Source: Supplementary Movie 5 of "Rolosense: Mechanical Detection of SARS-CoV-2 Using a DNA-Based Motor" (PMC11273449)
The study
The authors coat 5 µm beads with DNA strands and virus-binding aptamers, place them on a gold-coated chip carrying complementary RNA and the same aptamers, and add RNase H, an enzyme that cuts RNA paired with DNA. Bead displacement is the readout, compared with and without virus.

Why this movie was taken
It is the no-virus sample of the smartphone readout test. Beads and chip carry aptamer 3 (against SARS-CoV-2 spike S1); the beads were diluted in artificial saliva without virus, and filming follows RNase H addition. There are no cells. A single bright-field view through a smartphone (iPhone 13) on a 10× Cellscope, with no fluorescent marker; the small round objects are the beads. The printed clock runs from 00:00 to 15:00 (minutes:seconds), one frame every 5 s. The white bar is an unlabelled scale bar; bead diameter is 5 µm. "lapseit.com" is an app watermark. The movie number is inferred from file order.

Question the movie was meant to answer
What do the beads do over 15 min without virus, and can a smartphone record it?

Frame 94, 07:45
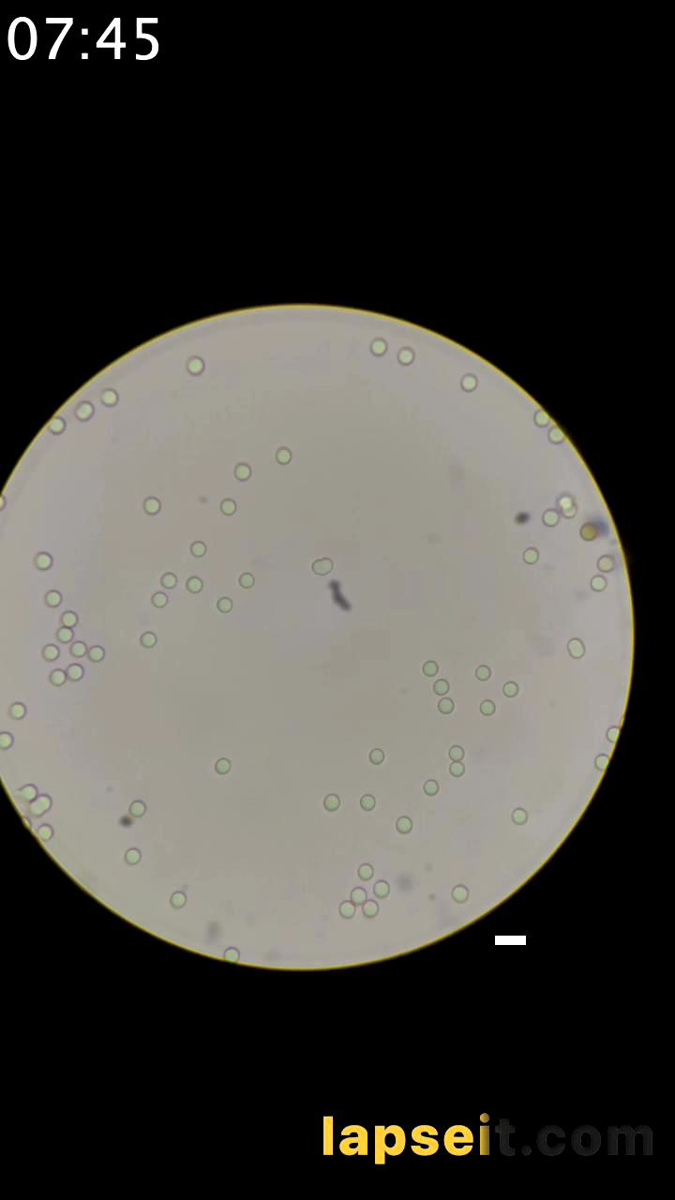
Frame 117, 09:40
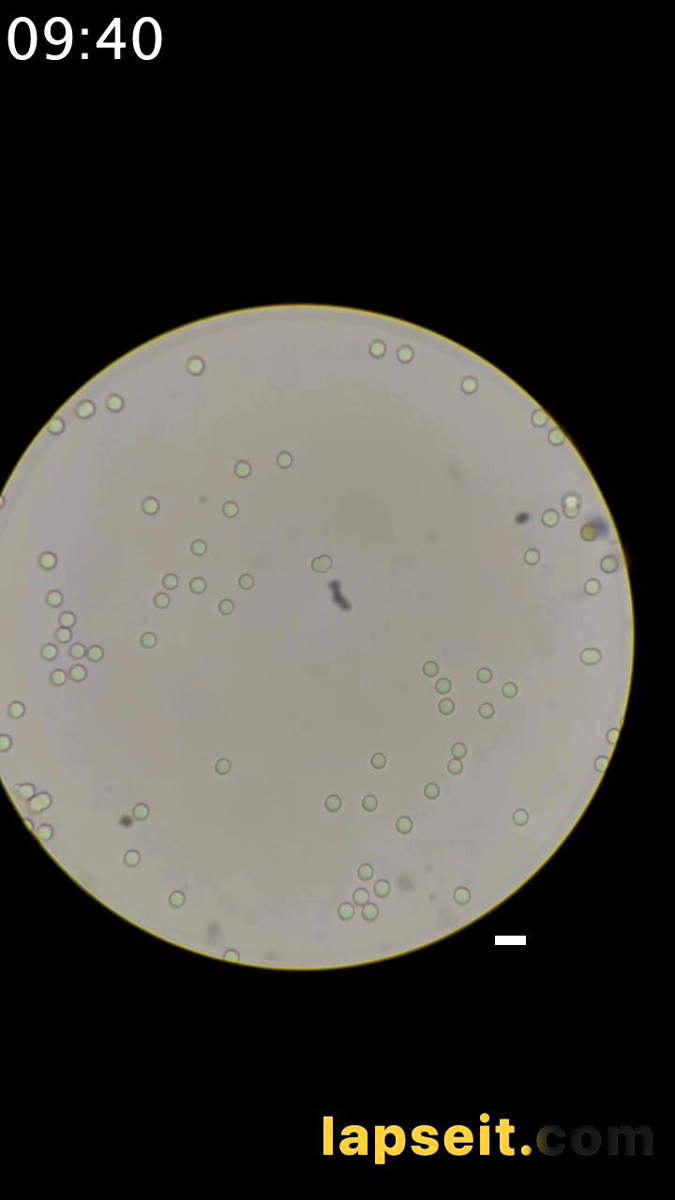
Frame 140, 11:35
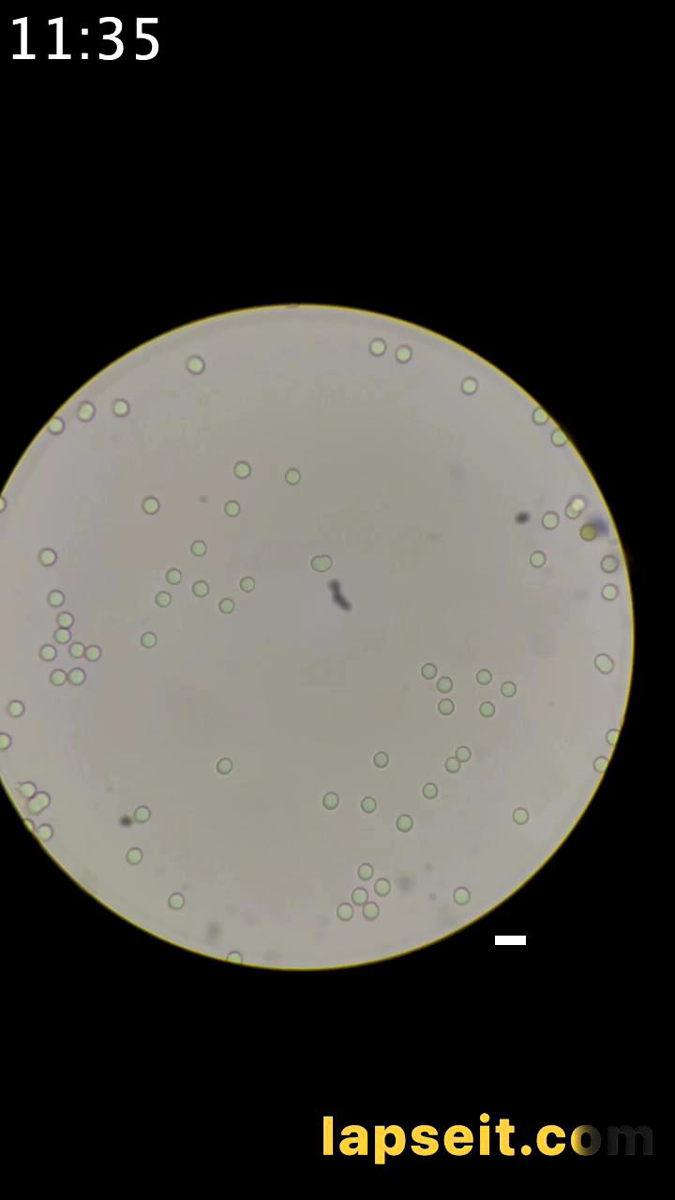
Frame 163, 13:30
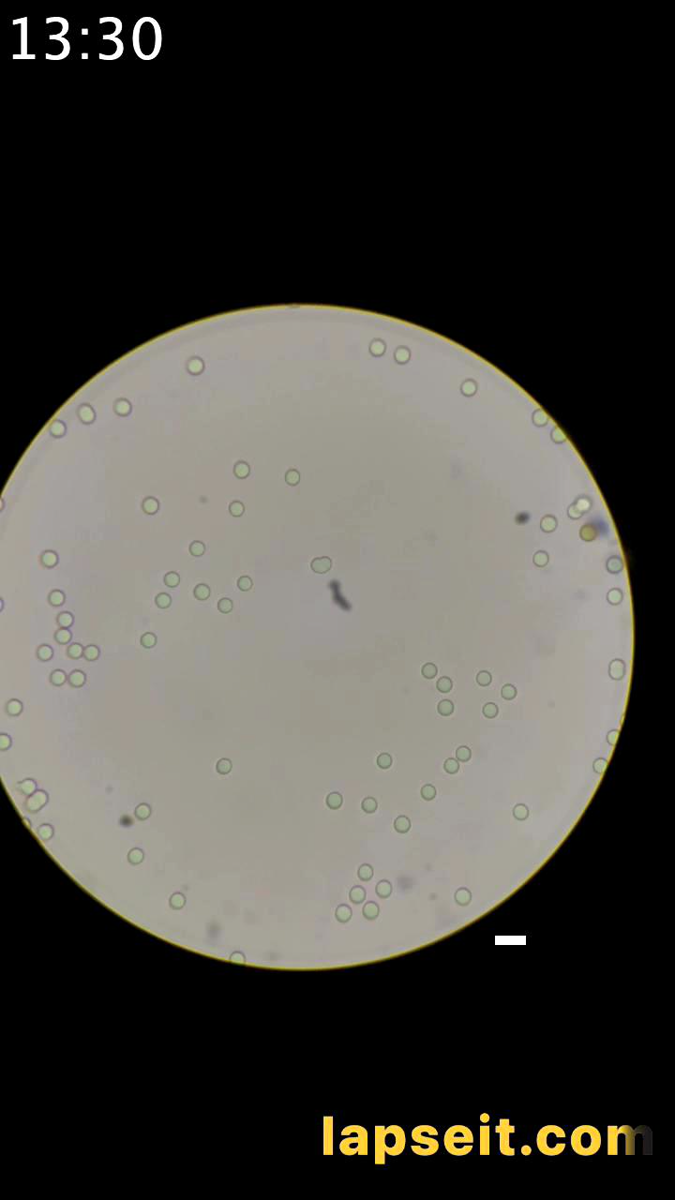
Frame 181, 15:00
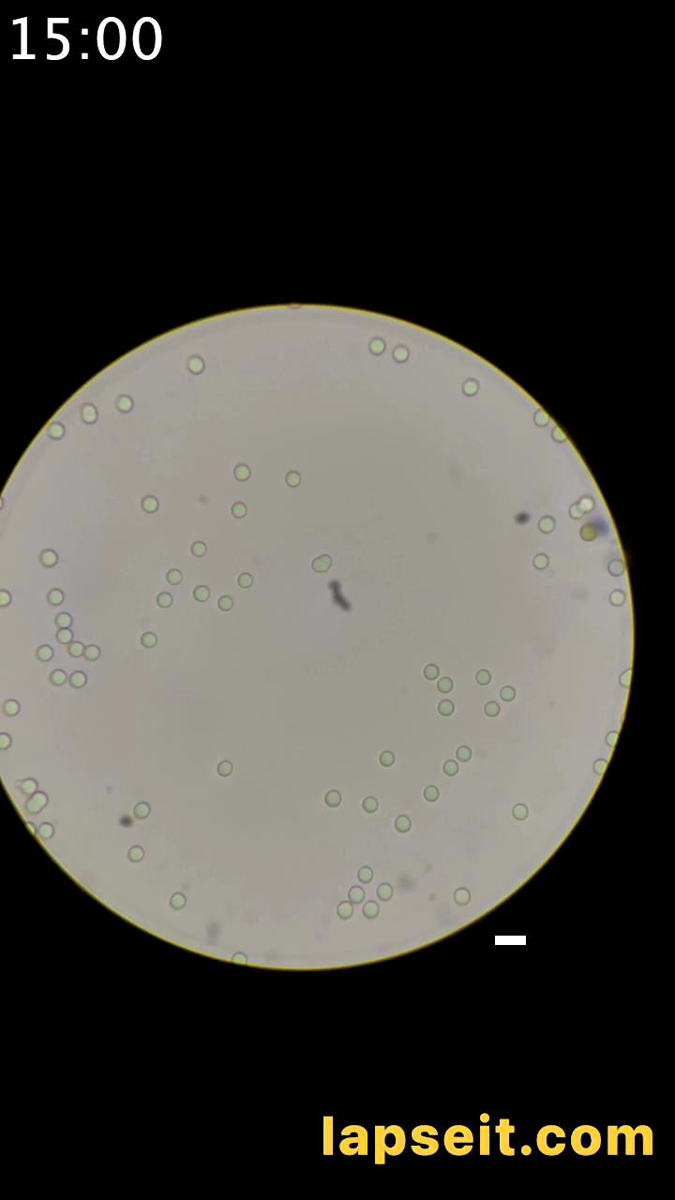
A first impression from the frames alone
A bead that sat almost still for 7-8 min begins a slow, nearly steady one-way creep. This bead shifts only by fractions of a micrometre until about 07:15-08:30. It moves slightly toward the lower field by 09:00, then advances outward a little in almost every later sampled frame, ending roughly 3 µm away. I estimate about 0.5 µm per minute with little sideways wander. The notes discuss fast loose particles, whose large jitter hides any bias. This slow bead has little jitter, so its run may be a cleaner candidate for burnt-bridge rolling. The delay is unexplained: gradual loss of strong links, late enzyme access or escape from a sticky patch could cause it (inference). Its direction matches the outward drift of the loose beads, so a shared push on a newly loosened bead remains a serious alternative.

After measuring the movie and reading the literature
Bead thought parked was already moving
One bead that seemed to sit still for seven minutes before creeping away had already wandered out by about a micrometre and come back; it did speed up later, but its run is within what these RNA-cutting beads do without virus.

What cannot be tested comes first: RNA was not imaged, so why this bead moved is inference. What follows concerns one bead of 35 tracked.

The first reader saw a bead rest for 7-8 minutes and then creep away. The creep is real; the rest is not. Over the first four minutes the bead moves left by about 3.5 px (1.1 µm), then drifts up and right, and by 6-7 min is back near its start. A second tracker gives the same loop, and subtracting a nearly parked neighbour leaves it. Its net shift at frame 88 is only 1.1 px, so still frames hide it. A hinge fit puts the bend at about 4:55, the loop's turning point.

From frame 88 it travels 10.6 px (3.4 µm; 2.6 µm after removing shared motion), first down, then right, then up-right. In this field 9 of 35 beads cover at least 10 px in some 7.6-min window.

Some measurements favour the first reader. After drift correction its early path is in the lower third (rank 24 of 35), and it shows the largest late/early speed-up of all 35 beads, 1.85-fold. The step increase has P 0.005 alone and about 0.19 allowing for 35 beads. Low early displacement plus a long late run is met by 1-2 of 35. A slower early phase is therefore possible; a standstill is not.

Out, back and then run is met by 3-4 of 35 beads here, while shuffled tracks predict 1.0-1.5 (range 0 to about 4.5), so no special mechanism is called for. It is met by 9 of 38 in the other no-virus movie, incompletely tracked, and by 0 of 10 in the virus smartphone movie, whose drift-corrected motion is at most 0.62 px.

A shared push is weak: neighbours go left, up and down, though one goes right as this bead does, and there is no significant outward drift. Dust cannot settle chip drift, because it sits in the optics.

The best explanation, about 75%, is ordinary RNase-H-driven rolling with uneven speed and directional memory of minutes: shuffling single steps almost never gives the run, two-minute blocks give it in 4%. The source paper already shows bent, winding no-virus tracks (Figs 5a, 2b, S7, S12, 4b). The nearest other paper opened, PMC11823613, reports U-turns and variable DNA motors; PMC10891099 reports dwell-then-run beads. Nothing new remains beyond this bead's path. The useful lesson is that, for this bead, displacement from the start hid motion.

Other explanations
(1) Gradual loosening or late enzyme access, i.e. a truly slower early phase: about 13%. For: the speed-up in a check. Against: about 1 µm of motion before the supposed release, and 1 of 35 beads will always rank first. Full standstill then release is excluded for this bead. (2) Shared push, tilt or chip drift as main cause: about 5%. Field mean over frames 88-179 is (1.5±0.75, 1.15±0.5) px; outward component 0.65±0.71 px, not significant. Neighbours within 120 px went (-5.7,-1.5), (0.1,-5.0), (0.4,6.6) px, though one (id4) went (8.1,-0.1), like this bead, and one (id16) had a 30-s step correlation of 0.48. Shared motion may supply about 2.5 of the 10.6 px. (3) Tracking, focus or exposure artefact: <2%; two trackers agree and the virus floor is low. (4) Thermal wandering of a tethered or loose bead: about 5%; memoryless surrogates seldom give the run.

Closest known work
PMC11273449 (opened, source): same motors and movie; bent no-virus tracks; no delay analysis seen. PMC11823613 (passages opened), nearest: same 5 µm DNA motors and RNase H; alpha 1.32±0.42, 6.2±4.5 µm in 30 min, U-turns, variability attributed to motor heterogeneity; differs in photoactivated start and fluorescent tracks. PMC10891099 (passages opened): protein burnt-bridge beads with near-immotile dwells then directionally persistent bursts, attributed to polyvalent binding; covers the first reader's dwell-then-run reading. PMC12670994 (passages opened): fuel-free version; tilt of 0.3-0.7 degrees gives directional drift. Left as new: nothing beyond one bead's measured path.

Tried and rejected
Dust marks as chip fiducials: rejected, the same dash sits at the same place in the virus movie, so it belongs to the optics; id13 and the field median were used instead. Alternative identity, bead id1 at (430,784): not above the row; mostly downward 6.6 px after frame 88, already 2.2 px off at 7.25 min. My first statement that its early path was at the field median holds only without drift correction. A first pass with a stricter rule counted 2 of 35 return-and-run beads. First tracking of si_002 kept 19 beads and was replaced. Other beads stay within 2 px until 7 min (id13, id15, id19, id27) but later reach at most 2-5 px.

